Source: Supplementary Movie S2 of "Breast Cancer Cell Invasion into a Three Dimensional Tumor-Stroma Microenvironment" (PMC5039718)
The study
The authors build a microfluidic chip in which a central tumor region (SUM-159 human breast cancer cells in a Matrigel and collagen I mix) is surrounded by a stroma region of collagen I gel, with media channels outside it. They use it to study cancer cell invasion and the effect of epidermal growth factor (EGF).

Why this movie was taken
It is a fluorescence time-lapse of individual cells within the stroma matrix, shown as a Z-projection, in one grayscale panel. In the time-lapse method, mCherry-labelled SUM-159 cells are mixed 1:9 with unlabelled ones, so the bright cells should be the labelled minority and most cells are not visible. The method gives a 10x objective, optical sectioning, z-steps of 3.45 µm and one stack every 45 min; the interval is not stated for this movie itself. Whether EGF was added is not stated. No clock or scale bar is printed, and the direction of the tumor region and channels is not marked.

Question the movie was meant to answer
What do individual cancer cells do inside a 3D matrix over time, in shape and in position?

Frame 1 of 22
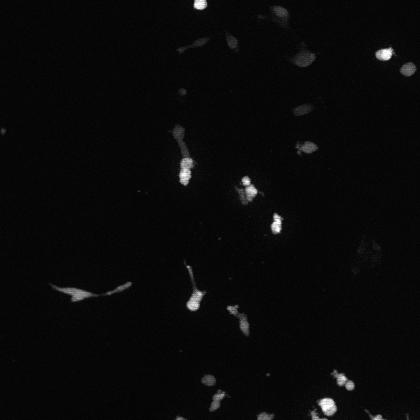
SUM-159 breast cancer cells are sitting as scattered individuals in a collagen I gel, a fibrous stand-in for breast stroma, and the movie asks how each one changes shape and moves through it. Only the mCherry-labelled cells show, probably about one in ten, so apparently empty space can hold unlabelled neighbours as well as collagen. In other work, such mesenchymal-like cells push actin-driven protrusions between fibres, grip them through integrins, and use actomyosin contraction to pull the body and stiff nucleus forward, cutting collagen with proteases such as MT1-MMP where pores are too tight. Cells can also round up and squeeze through with weaker adhesion.

The population is already mixed in shape. One cell near the centre is strongly polarized, with a bulky rounded body and a single long, thin process, which could be a leading protrusion or a trailing tail; only movement will tell. Off to one side, a spindle-shaped cell tapers toward a second slender body, either two cells in contact or one stretched cell. Others are compact, or carry short knobby projections that may be blebs or small probing protrusions. Lobed pairs could be touching cells, recent divisions, or cells overlapping in the Z-projection. One frame shows polarity, not yet migration.

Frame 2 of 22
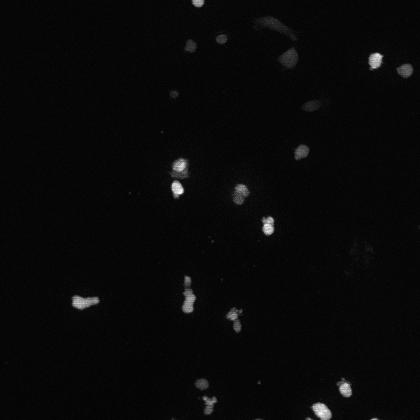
Many of the labelled cells have pulled in their processes and become compact, so this interval is dominated by retraction rather than advance. The long spindle shortened from both ends into a stubby club, favouring one stretched cell over two. The polarized central cell's thin process is now a short, thick segment joined by a faint neck, while its body stayed nearly in place: this protrusion withdrew without hauling the cell forward. Above it, the faint elongated cell next to the bright pair has probably gathered into the rounded patch now overlapping them.

Actomyosin contraction with loss of integrin grip on collagen would produce this within tens of minutes. So many cells retracting together suggests a shared cause, perhaps cooling or handling around imaging, though coincident protrusion cycles are possible. It was not universal: a faint cell near the top stretched into a spindle. Small specks shifted with the cells, so much of the common sideways displacement is drift, not migration.

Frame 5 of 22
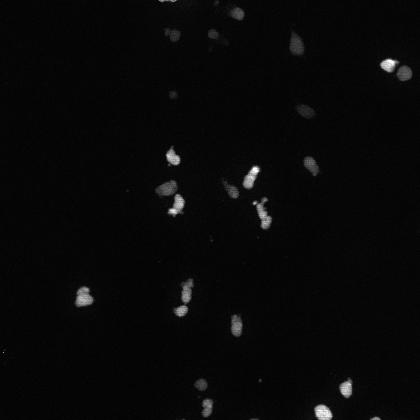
The cells are now actually migrating: they have begun protruding again, so the earlier mass retraction was brief, and several bodies shift while debris in the gel barely moves. Directions differ, so no common guidance shows yet. The faint spindle near the top travels along its own long axis and ends compact beyond its former tip, probably pulled forward by contraction with rear release. The overlapping central pair separates, the brighter cell extending a lobe away from its partner, which is left with a tapered process.

The cell below that pair sends out a knob-tipped branched process, pinches into an hourglass, then shifts mass forward. Another, farther down, empties its branched end through a neck into the opposite lobe. Such waists suggest the nucleus or cell body squeezing through tight collagen pores. The club-shaped cell instead withdraws one process and bulges at a new site, repolarizing with little travel.

The supposed single polarized cell now looks like two bodies, from separation of touching cells, division, or a neck too thin to see.

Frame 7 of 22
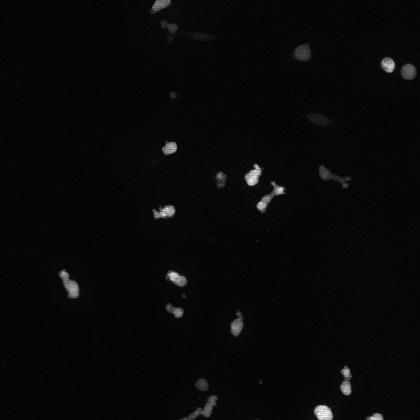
The cells are now turning protrusion into travel in sequence: they send out a thin process, branch its tip, then move the body into it. The cell below the central pair shows this best. It extends a long neck with a forked tip, then loads that tip with cytoplasm until it becomes a dumbbell, with the rear lobe shrinking. A dimmer cell to its right also throws out a forked process, but its body has not followed. Forking probably means the front is testing alternative paths between collagen fibres, with one branch later winning adhesion.

The far-left cell's body advances behind its knobbed lead. The two bodies split from the supposed single cell now move apart, the upper one gathering into its former branched front, which favours two cells; a small speck between them may be shed tail material.

Behaviour stays uneven: the bright cell above the former faint-bright pair rounds up, its faint neighbour below fades to a barely visible, blurred patch shifted toward the top, probably leaving the imaged depth or spreading thin, and the big lower-right cell hardly moves.

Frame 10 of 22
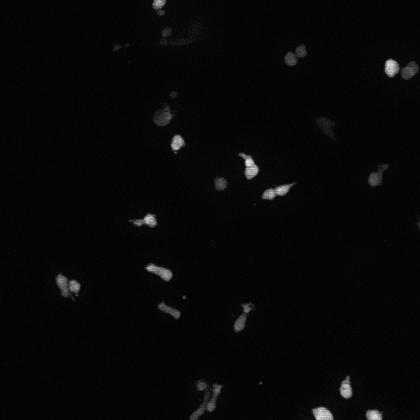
Three cells appear to have divided, so proliferation now interrupts migration. The far-left cell, previously led by a knobbed protrusion, withdrew it, became a smooth sphere, then gave rise to two touching bodies. The large dim round cell to the upper right likewise became two smaller bodies, and the dim round cell at the far upper right, beside a brighter one, turned two-lobed. In other work, breast cancer cells dividing in collagen make room by pushing on fibres through spindle elongation and cytokinetic ring contraction [PMC7887597]; these cells probably do the same. One far-left daughter is already elongated and so probably re-adhering, while the upper-right pair remains round. Rounding alone is not division: the bright cell left of centre became compact and brighter, then relaxed as a single body.

Elsewhere, protrusions pay off. The dim forked cell to the right of the central pair, whose body had lagged, stretched, then carried its mass past its old fork, with a new process ahead. The dumbbell cell replaced its fork with one tapered tip, supporting the one-winning-branch idea. The faint cell that had nearly disappeared probably returns as a dim round body beyond its bright neighbour, about three cell widths farther on, so it had kept travelling. Cells left of centre move another way, so still no common guidance is evident. The lower-right hourglass drew back into one body, a failed advance.

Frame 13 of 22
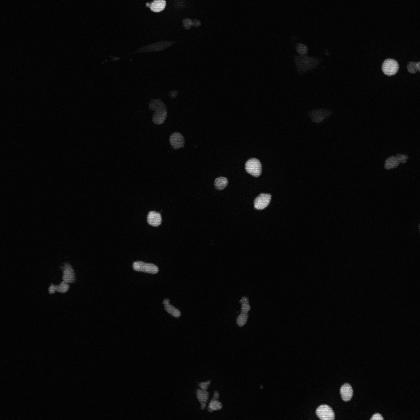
Several cells have given up polarity and rounded up, so migration pauses in part of the population. The dumbbell cell drew its tapered tip back into its rear lobe, so the branch I called a winner did not carry the body forward. Its upper neighbour first shifted mass into its front, then absorbed the leftover tail. The process-bearing cell left of centre and one at lower right also became smooth and compact. Actomyosin contraction with adhesion loss fits this gradual withdrawal, and mitotic entry is possible, but none of these cells has yet divided.

Others keep moving: the far-right cell's body followed its former process, the faint spindle near the top slid along its axis, and the rod-like cell left of centre advanced with blunt ends, so visible thin protrusions are not always needed. The far-left daughters briefly compacted, then sent out a knobbed process. One upper-right daughter spread into a faint, broad shape while its sister stayed round, so the two probably re-adhere at different rates.

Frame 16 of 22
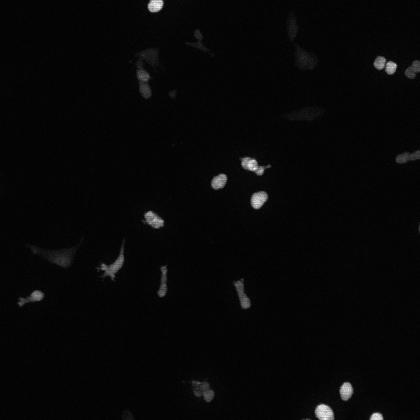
Some of the rounded cells are finishing mitosis while their neighbours restart migration. The bright round cell at far upper right first became lobed, then resolved into two nearly equal spheres now slightly apart, a division in steps. The bright cell above the central group broke into unequal lobes, one of which now sends out a thin process. That could be division along the depth axis followed by re-adhesion, or heavy blebbing. The process-bearing cell left of centre stays round, then lengthens with a cleft, so its division is only suspected.

The former rod-like cell retakes polarity: it shortens, throws branches to one side, then pulls its round body into them, leaving a tapered process, which ends its phase of blunt gliding. The far-left daughters separate, one spreading broad and faint, the other travelling behind a forked front; the slower daughter in the older upper-right pair has also elongated. Cells advance in different directions while the large lower-right cells stay put, arguing against drift and common guidance.

A round cell above and left of centre, which had lost more than half its mCherry signal since frame 10 while keeping its place and its sharp outline, is now gone. Reporter loss at death or a move out of the imaged depth would both fit.

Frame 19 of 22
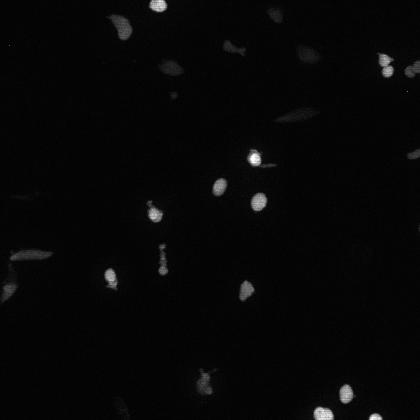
Much of the population has returned to migration, with each cell choosing its own route. The lobed chain at upper left extends a forked front and hauls its constricted body past the broad faint cell, then emerges as one tapered cell. They crossed and parted, perhaps at different depths, and this is among the longest moves here. Both far-left daughters travel outward, one now a spindle.

The slender cell below centre advances with beaded waists, probably squeezing through successive tight collagen gaps. The former rod-like cell absorbs its tail, rounds, then sends a knobbed front in a new direction, so contraction here was a brief reset of polarity.

The cleft cell left of centre looks like one compact body again, with a new process. Either its cleft was only a shape change, or two daughters now lie stacked in depth, so its division stays open. One far-upper-right daughter grows pointed processes while its sister stays round, again suggesting uneven re-adhesion. The thin process by the bright central cell now looks detached: a small cell or a shed fragment. The large lower-right cells remain static.

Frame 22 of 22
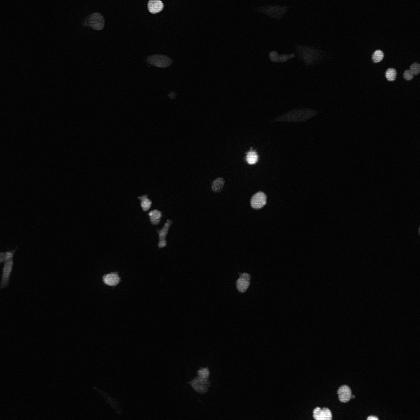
The cells keep cycling individually between protrusion, travel and rounding to the end. The small forked cell near the top makes one of the longest moves, its body following the fork toward the broad faint cell. The slender cell below centre also advances behind its tip, then branches midway. The far-left spindle keeps sliding outward, past its sister and largely out of view, while the sister turns up toward its path, so the daughters cross.

Left of centre, the knob-bearing round cell first shows a two-pointed body lying across it, then separates into two smaller cells, each carrying about half the mCherry signal of the single body. Division with late separation of the daughters, which probably lay over each other in depth, fits this best.

The pointed far-upper-right daughter pulls in its processes and moves apart from its sister as a sphere, so its re-adhesion was only transient. The piece detached from the bright central cell disappears while that cell stays compact, which fits a shed fragment better than a daughter.

A round central cell dims abruptly while neighbours stay bright. The same cell was as dim in frames 10 to 12 and then brightened again, so a shift in depth is likelier than mCherry leakage at death. With routes still divergent and the large lower-right cells static, motility here looks intermittent and cell-specific.

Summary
SUM-159 cells in this gel move by repeated, individual cycles. A cell extends a process, often forked, shifts its body through a narrow waist into it, then withdraws the rear or gives up and rounds. From other work, actin protrusion, integrin grip and actomyosin contraction probably drive this; none is labelled here. Many cells retracted together between frames 1 and 2, then protruded again and travelled in different directions by frame 5. By frame 10 three cells, at far left, upper right and far upper right, had each become two bodies or two lobes, probably by division. Around frame 13 several cells rounded. By frame 16 a bright far-upper-right cell had become two spheres, while neighbours regained polarity. Frames 19 to 22 brought long moves by some cells, renewed rounding by others, a fifth probable division left of centre, and little travel by the large lower-right cells. If the 45 min interval applies, the movie spans about 16 h, with retraction in the first 45 min, three divisions by about 7 h and a fourth by about 11 h. That interval is uncertain: the clock in Movie S1 advances about 17 min per frame although its legend says 45 min.

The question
Partly answered. Individual cells clearly change shape repeatedly between spindle, forked, waisted and round forms, and some bodies move several cell lengths while others stay put. Frames 5 to 10 show protrusion followed by body movement, as in the far-right dim cell, frame 13 shows failed advances, and frames 16 to 22 show renewed travel. Routes differ, so no shared guidance is evident. The movie cannot give true speeds or 3D paths, because scale and interval are missing, depth is projected and some identities were lost between frames. Fading is ambiguous for the same reason: one cell nearly disappeared and probably came back, another dimmed and recovered, and a third dimmed in place and never returned, through death or depth. The movie cannot show invasion away from the tumor, an EGF effect, or how cells deform or cut collagen.

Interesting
First, daughters differ in recovery after probable divisions. The far-left and upper-right daughters spread or migrate, whereas the bright far-upper-right pair is round in frame 22, and its dim neighbour, two-lobed from frame 10, also looks like a round pair. Local matrix or inherited adhesion could explain this. Daughters resolved as separate bodies at the bright far upper right and left of centre each carry roughly half the parent's mCherry signal, which supports division. These cells rounded first, although other cancer cells often stay elongated through mitosis in collagen [PMC4872764]. Confidence is moderate; a nuclear marker, an adhesion reporter and collagen reflection imaging would test it.

Second, some cells become broad and faint, such as a far-left daughter in frame 16. Spreading may thin the mCherry-filled cytoplasm, or these cells may lie flat on a chip surface and not in 3D. The paper's own 2D cells favour the surface idea: in Movie S7 many are broad and tapered, and in Movie S6 the spread flat cell is far larger than the compact, forked cells beside it. Confidence in the appearance is high, in the cause low to moderate; depth-resolved stacks would distinguish the two.

Third, large round cells at lower right hardly travel while others roam, suggesting a sessile state or tight local pores. Confidence in the immobility is high, in the cause low. Longer tracking, pore mapping and protease or ROCK inhibition could separate these. One is notched in frames 21 and 22, so it may be dividing.

